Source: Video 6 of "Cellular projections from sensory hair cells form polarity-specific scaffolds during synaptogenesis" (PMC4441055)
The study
The authors film newly born hair cells and nerve endings in neuromasts, the small lateral-line organs of living, anaesthetised zebrafish larvae 2-4 days old, and use serial block-face electron microscopy to study how hair cells become innervated.

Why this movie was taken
It shows a neuromast lacking lateral-line neurons. In such experiments the posterior lateral-line ganglion was destroyed with a laser at 2 days in larvae carrying Tg(hspGFF4A; UAS:nfsb-mCherry; myo6b:actin-GFP). Green is actin-GFP in hair cells, dimmer in younger cells; neurons would carry mCherry, but none is visible here. The two nascent hair cells are at the top edge of the cluster. Single panel, fluorescence confocal time-lapse, viewed tangentially to the body surface; the paper's images have anterior left and dorsal up. The segment covers 6.3 h in 25 frames, roughly 15 min apart if evenly spaced (the methods give 20 min, so the interval is uncertain). No clock or scale bar is visible.

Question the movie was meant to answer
How do young hair cells look and behave over time when lateral-line neurons are absent?

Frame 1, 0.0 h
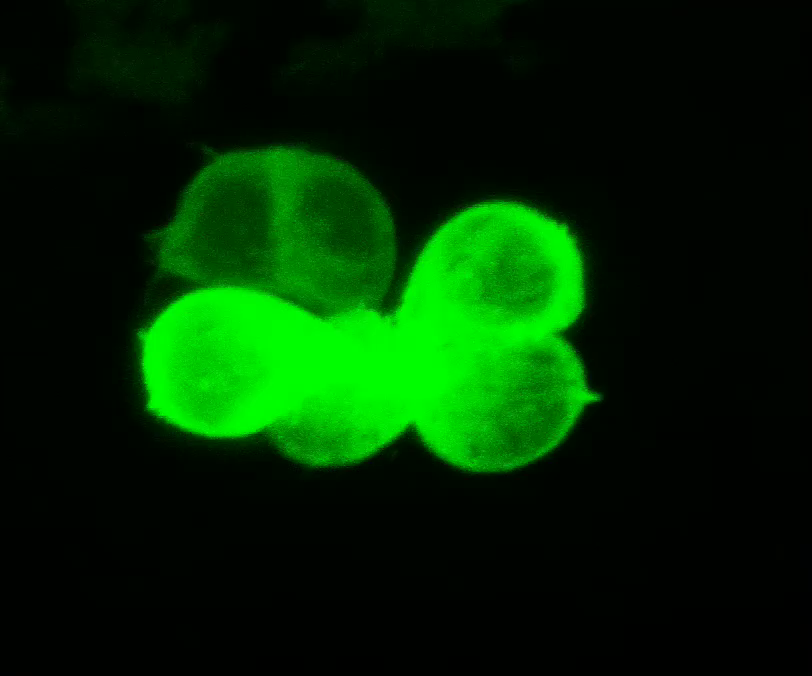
A neuromast senses water flow with hair cells whose apical hair bundles gather at its centre, while their bases release transmitter onto lateral-line afferents. New hair cells normally arise as sister pairs from a dividing progenitor and acquire opposite bundle polarities. Each afferent then synapses mainly with cells of one polarity, so a newborn cell must be matched to the right nerve ending. Here the ganglion has been destroyed, and no mCherry-labelled neurite is visible, so whatever shapes the young cells make occur without detectable neuronal contact. The test is whether their behaviour is intrinsic or needs signals from the nerve.

At the start, the two nascent cells lie dorsally as a closely apposed pair, probably sisters, sharing one straight border. Their actin-GFP is weak, as expected if myo6b-driven expression began recently, and the dark centres are probably nuclei. At least four older cells have accumulated far more reporter; their rounded bodies converge on a saturated centre, where apical actin probably overlaps. The anterior nascent cell already bears fine actin-containing projections on its outer, anterior edge, whereas its partner's outer border is smooth. A short spike also projects from a posterior mature cell. Protrusions can therefore exist without visible neurites, though their dynamics and bundle polarity cannot be judged yet.

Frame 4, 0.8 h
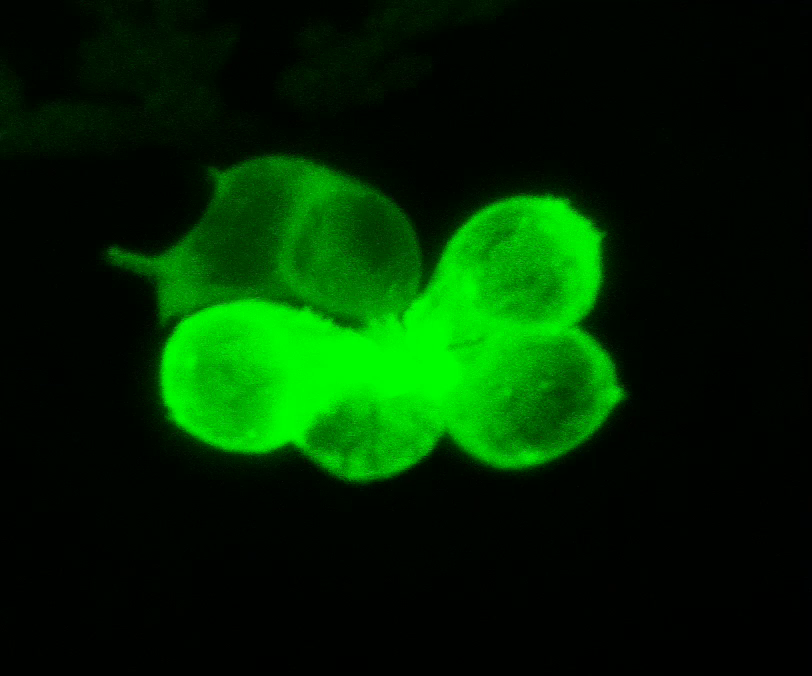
The anterior nascent cell is actively remodelling its outer edge, with no labelled neurite to trigger or guide it. Its fine anterior fringe gives way by 0.5 h to a broad anterodorsal corner, which then shrinks to a small spike while a thin process, roughly half a cell body long, reaches out anteriorly. Such turnover between single frames fits rapid actin assembly and disassembly, probably filopodia-like extension with cortical contraction. The edge between the two points is now concave, as if the cortex were under tension between attached tips, perhaps holding onto unlabelled supporting cells.

The sisters seem to overlap briefly at 0.3 h, when their straight border and the anterior cell's dark centre disappear beside the rounder partner; by 0.5 h they lie side by side again, and by 0.8 h the border curves around the partner. This could be residual rocking, which newborn pairs are known to do before settling into position (PMC7806267), or a focal shift. A fine dorsal filament at 0.3 h, whose owner is unclear, is brief. The posterior mature cell's spike disappears and returns only as a blunt nub, so mature cells are also motile but on a much smaller scale. Visible nerve contact is therefore not required for protrusive activity; whether the processes are exploratory remains a guess.

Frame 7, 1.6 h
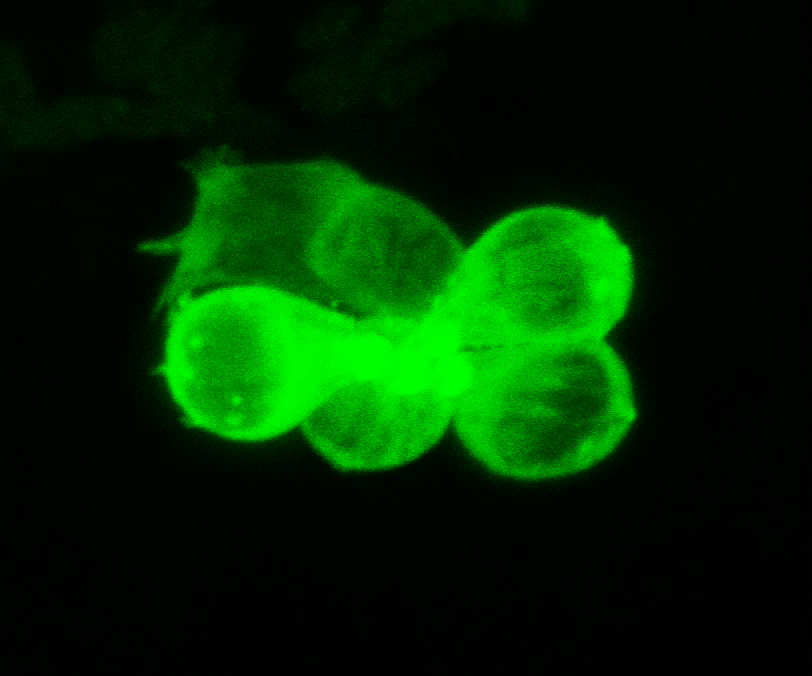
The anterior nascent cell goes through a full cycle of withdrawal and regrowth, still with no labelled neurite to drive it. By 1.0 h its processes are gone and its body is round and smooth, so any attachment at their tips was short-lived. A small anterior fringe appears at 1.3 h with a tuft near the sisters' dorsal border. By 1.6 h the cell has spread into an angular shape, with a frilled anterodorsal tuft, an anterior spike and a process along the neighbouring mature cell. Faint signal beyond its edge at 1.3 h suggests some processes lie partly out of focus.

Collapse within one frame and rebuilding over two suggest alternating cortical contraction and actin-driven protrusion. Regrowth on the same outer side hints at a lasting bias, perhaps from internal polarity or unlabelled supporting cells. The partner stays mostly rounded, so the sisters are not synchronised. Mature cells keep their flask shapes, changing only small spikes and nubs, consistent with large-scale motility belonging to an immature stage.

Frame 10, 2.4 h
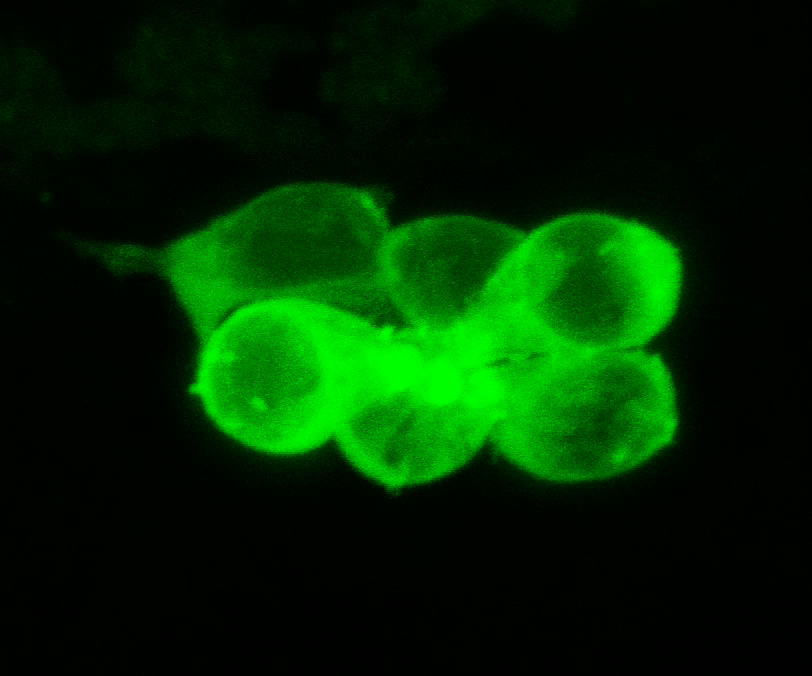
The anterior nascent cell concentrates its protrusive activity into one dominant anterior process, still without a visible neurite. By 1.8 h its dorsal tuft is gone and a single short, forked process remains. By 2.1 h the cell body tapers into a frilly extension about one mature-cell diameter long, its longest so far. By 2.4 h the extension is thinner and points more directly anteriorly, while a small tuft appears at the cell's opposite dorsal corner. A speck near the former tip could be a remnant or an out-of-focus part. Actin assembly probably became focused at one site while cortical tension rounded the rest, strengthening the case for an anterior bias that does not require nerve contact.

The partner remains round, and a notch now separates the sisters dorsally, so their visible contact has shortened. A faint streak dorsal to the posterior mature cell at 2.1 h has no clear owner. Mature cells still make only nubs.

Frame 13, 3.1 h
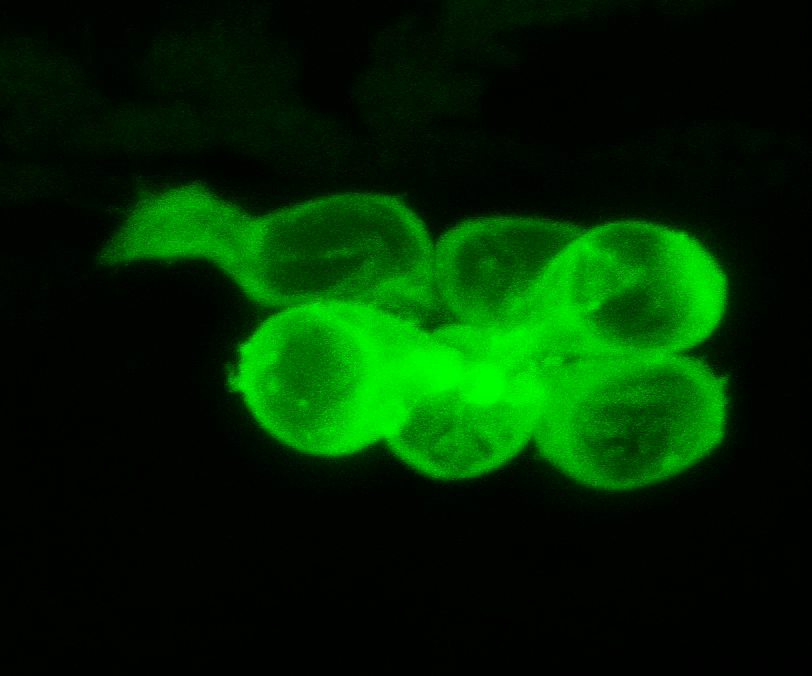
The anterior nascent cell turns its thin process into a large, foot-like projection, still with no labelled neurite to receive it. By 2.6 h the process has spread into a ragged, frilled lobe. By 2.9 h it is a broad, tapered lobe on a narrow neck, reaching about one and a half mature-cell diameters from the body, its longest so far. By 3.1 h the lobe is shorter and blunter, with a thicker neck and a more dorsal tilt. Reporter fills the lobe while the probable nucleus stays in the body, so the cell is probably moving cytoplasm as well as actin forward. "Filopodia-like" was therefore too narrow a description; this is closer to a pseudopod with fine spikes at its edge, although a focal shift could exaggerate its broadening.

The partner stays rounded and lobeless. Mature cells make only brief tufts, including one on the anterior cell at 3.1 h. Sustained anterior reach thus needs no visible nerve contact, but its target, if any, is unknown.

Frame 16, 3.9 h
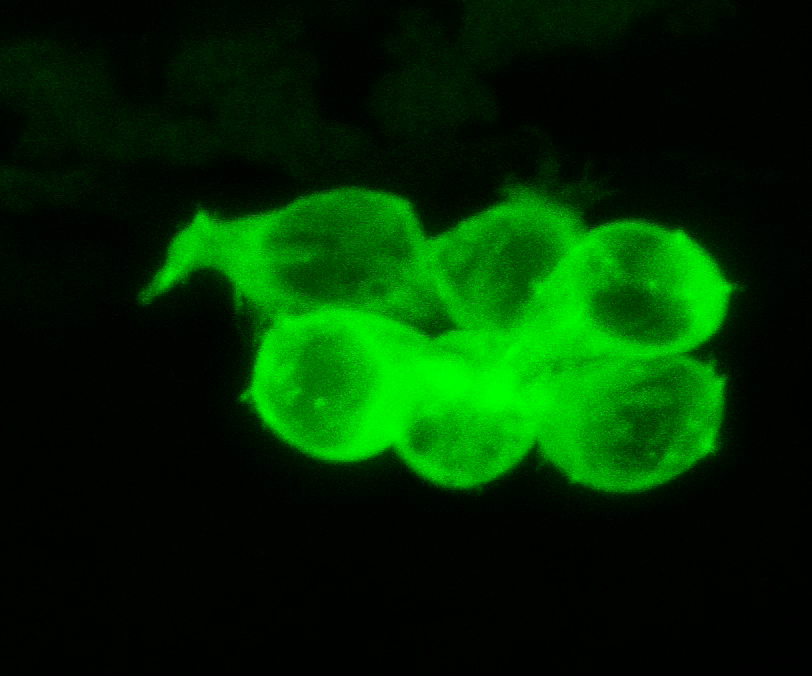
The partner cell now begins protruding vigorously too, so large-scale motility without visible neurites is no longer limited to one sister. Its dorsal edge shows only a faint, low fringe at 3.4 h, bears ragged processes by 3.7 h and carries a broad fringe of fine fingers by 3.9 h. The fringe is continuous with the partner's border, though some of the dim filaments may lie out of focus. This weakens the idea of a specifically anterior bias: the sisters' main projections reach anteriorly and dorsally, so each may simply favour its free, outward side. The preference is not absolute, because at 3.7 h the anterior cell also bears short dorsal processes, including one at the corner facing its partner.

The anterior sister keeps its projection but reshapes it. The lobe bends ventrally at 3.4 h, thins into a curved hook by 3.7 h, then shortens slightly and kinks, with a dorsal spike at the bend. Fine processes also descend from its base beside the anterior mature cell. Local retraction and new actin assembly probably redirect the arm without full collapse, unlike at 1.0 h. Mature cells still make only short spikes.

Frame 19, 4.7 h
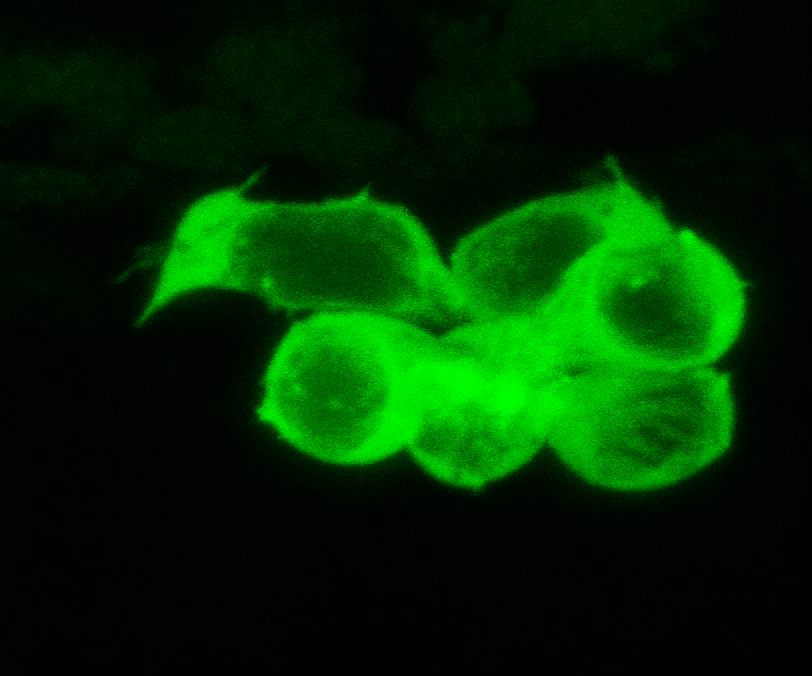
Both sisters now stretch away from each other, each led by a broad projection, still with no visible neurite. The anterior cell's hooked arm widens by 4.2 h into a triangular lobe with a ventral spike and a dim process reaching further anteriorly, while the fine processes at its base disappear. At 4.5 h a concave edge spans its dorsal and ventral spikes, with a dim, ragged sheet beyond, probably a thin or partly out-of-focus lamella. By 4.7 h that sheet has mostly withdrawn and the neck is wide. The cell's dark, probably nuclear, centre has shifted anteriorly past its mature neighbour by about one-sixth of a mature-cell diameter since 3.9 h, so the body is following its protrusion a little, perhaps pulled by actin-based traction.

The partner consolidates its dorsal fringe into a frilled lobe by 4.5 h, then a tapered, spiked one leaning posteriorly over the mature neighbour. The notch between the sisters deepens, leaving contact mainly toward the cluster centre, where hair-cell apices gather; an apical attachment may hold the pair together while their outer, probably basal, sides move apart. This refines the outward-bias idea: both seem to favour the side away from their sister, perhaps through contact inhibition. Mature cells barely change.

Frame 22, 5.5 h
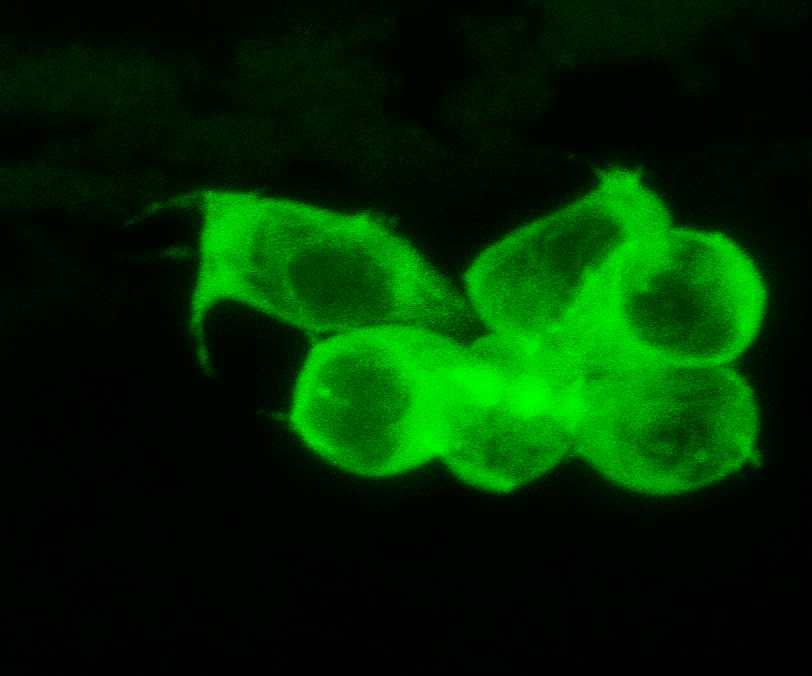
The anterior sister stops extending a single arm and spreads its leading side, then probes from several points, still with no visible neurite. By 5.0 h the neck has merged into a broad, blunt front, from which a faint filament about one mature-cell diameter long reaches anteriorly; by 5.2 h the filament is largely gone. By 5.5 h the front is a concave edge between two corners, with a thin dorsal process, a fainter middle one and a long, curved ventral one, probably reflecting cortical tension between new sites of actin assembly. The opposite end tapers toward the cluster centre, where hair-cell apices gather, so the projecting side is probably basal. In innervated neuromasts, hair cells 5-15 h old are known to extend dynamic basal projections during innervation (PMC5997450).

A now clearly outlined dark oval, probably the nucleus, sits well behind the front but has moved slightly further anteriorly past the mature neighbour, so the body is still being drawn along. The partner raises a thick, frilled dorsal lobe at 5.0 h, then shortens it to a tufted corner by 5.5 h. The sisters are now at their furthest apart: their dark centres lie about 1.75 times as far apart as at the start, and the notch between them is at its deepest, leaving contact only near the cluster centre. Mature cells make only short spikes.

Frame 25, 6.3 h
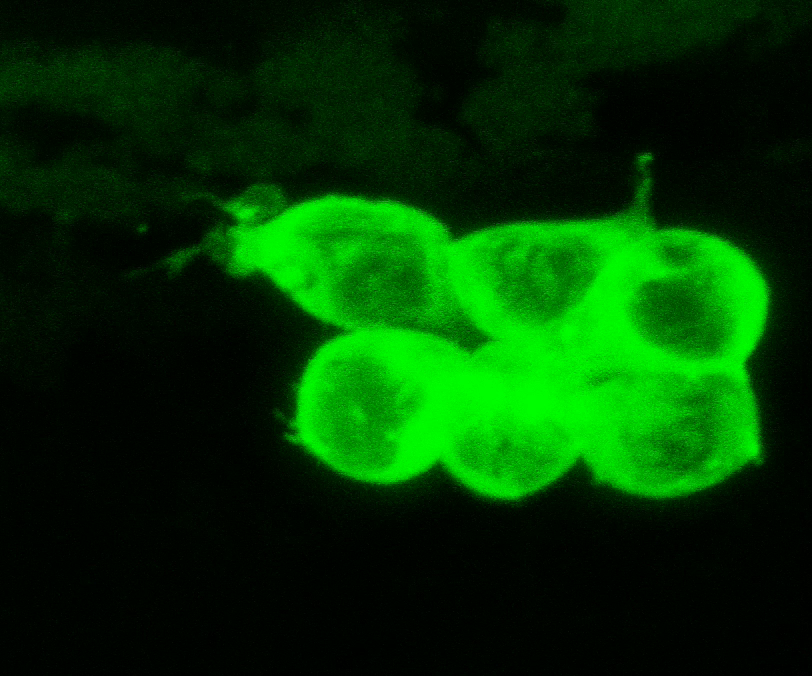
Both sisters pull in their broad protrusions and draw back toward each other, yet each keeps probing from its outer side, still with no visible neurite. The anterior cell extends a long dorsal filament and several fine ventral ones at 5.8 h. By 6.0 h its front has narrowed to a ragged stump with faint filaments still reaching anteriorly, and by 6.3 h a rounded body ends in a blunt neck bearing a loop-like process and branched filaments. The partner raises a tall dorsal lobe at 5.8 h, flattens by 6.0 h, then sends up a thin stalk with a bright tip. Cortical contraction probably retracts the lobes while local actin assembly continues at the same outer sites.

The notch between the sisters largely closes as the anterior cell body rebounds by about a third of a mature-cell diameter, so much of their separation was reversible stretching. It is not fully undone: their dark centres remain roughly 1.3-1.5 times as far apart as at the start. The overall brightening at 6.3 h includes the background, so it is not evidence of more actin or reporter. Mature cells make only short spikes. In this neuromast, vigorous protrusion by young cells therefore persists for hours without detectable innervation; whether nerves normally tune it needs an innervated comparison.

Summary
In a neuromast, hair cells pass water-flow signals to lateral-line afferents through synapses at their bases, so each newborn cell must acquire suitable nerve contact. Here the afferents are absent as far as the mCherry label shows. The two nascent cells, probably sisters, begin closely apposed and weakly labelled with actin-GFP. The anterior one already bears fine projections at 0.0 h, withdraws them by 1.0 h and regrows them by 1.6 h. It then builds a foot-like lobe that is longest, about 1.5 mature-cell diameters, at about 2.9 h. Its partner stays mostly rounded until a dorsal fringe appears at 3.4-3.9 h. The sisters move apart gradually, each led by an outward projection, and are furthest apart at 5.5 h, at about 1.75 times their starting spacing. By 6.3 h their bodies have rounded and drawn partly back together, but branched processes and a thin stalk persist. Actin assembly at outer, probably basal, sites, alternating with cortical contraction, probably drives these changes. Mature cells stay rounded or flask-shaped and make only small spikes or tufts. The young cells' reporter rises from roughly a third to over half of the anterior mature cell's brightness, consistent with maturation, although fading of the mature cells contributes.

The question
Without visible lateral-line neurites, young hair cells remain highly dynamic, extending, reshaping and withdrawing large projections for hours. The movie shows this clearly, notably at 1.6, 3.1, 4.7 and 6.3 h, and shows that detectable afferent contact is not needed for it. In other work, hair cells 5-15 h old extend dynamic basal projections during innervation (PMC5997450); here such projections form without a visible target. Innervated neuromasts in the same paper's Videos 2 and 3 also show nascent cells projecting for hours, so the projections themselves look intrinsic. There, a long arm often curves around a mature neighbour beside labelled terminals, whereas here it mostly reaches away from the cluster and hooks only at times. This hints that nerves influence direction or stability, but so few neuromasts cannot establish it. Unlabelled fibres, such as efferents, cannot be excluded. The uncertain frame interval limits rate estimates, and the movie does not show when the activity ends.

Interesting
1. The sisters protrude mainly on sides facing away from each other (4.7 h), although the anterior cell also makes short processes toward its partner (2.4 and 3.7 h). Innervated pairs in Videos 2 and 3 project outward too, so the pattern does not need nerve loss. Contact inhibition, intrinsic polarity or simply free space could explain it. Ablating one sister, or labelling supporting cells, would help separate these explanations.

2. The partner starts vigorous protrusion about three hours or more after the anterior cell was first seen protruding. Faint filaments of unclear owner at 0.3 and 2.1 h might be the partner's, so confidence in the delay is moderate. Sisters may differ in fate or maturation rate. Emx2 delays apical protrusion and is normally active in the anterior sister (PMC7806267), yet here the anterior cell leads, so Emx2 delay does not simply explain these outward projections. Tracking pairs from division in three dimensions with fate reporters would test it.

3. The sisters' bodies separate and partly rejoin without exchanging places, keeping contact near the cluster centre, where apices gather. Apical adhesion may tether them during stretching. The partial reversal is fairly certain, the tether a guess. A junction marker, followed by cutting the contact with a laser, would test it.

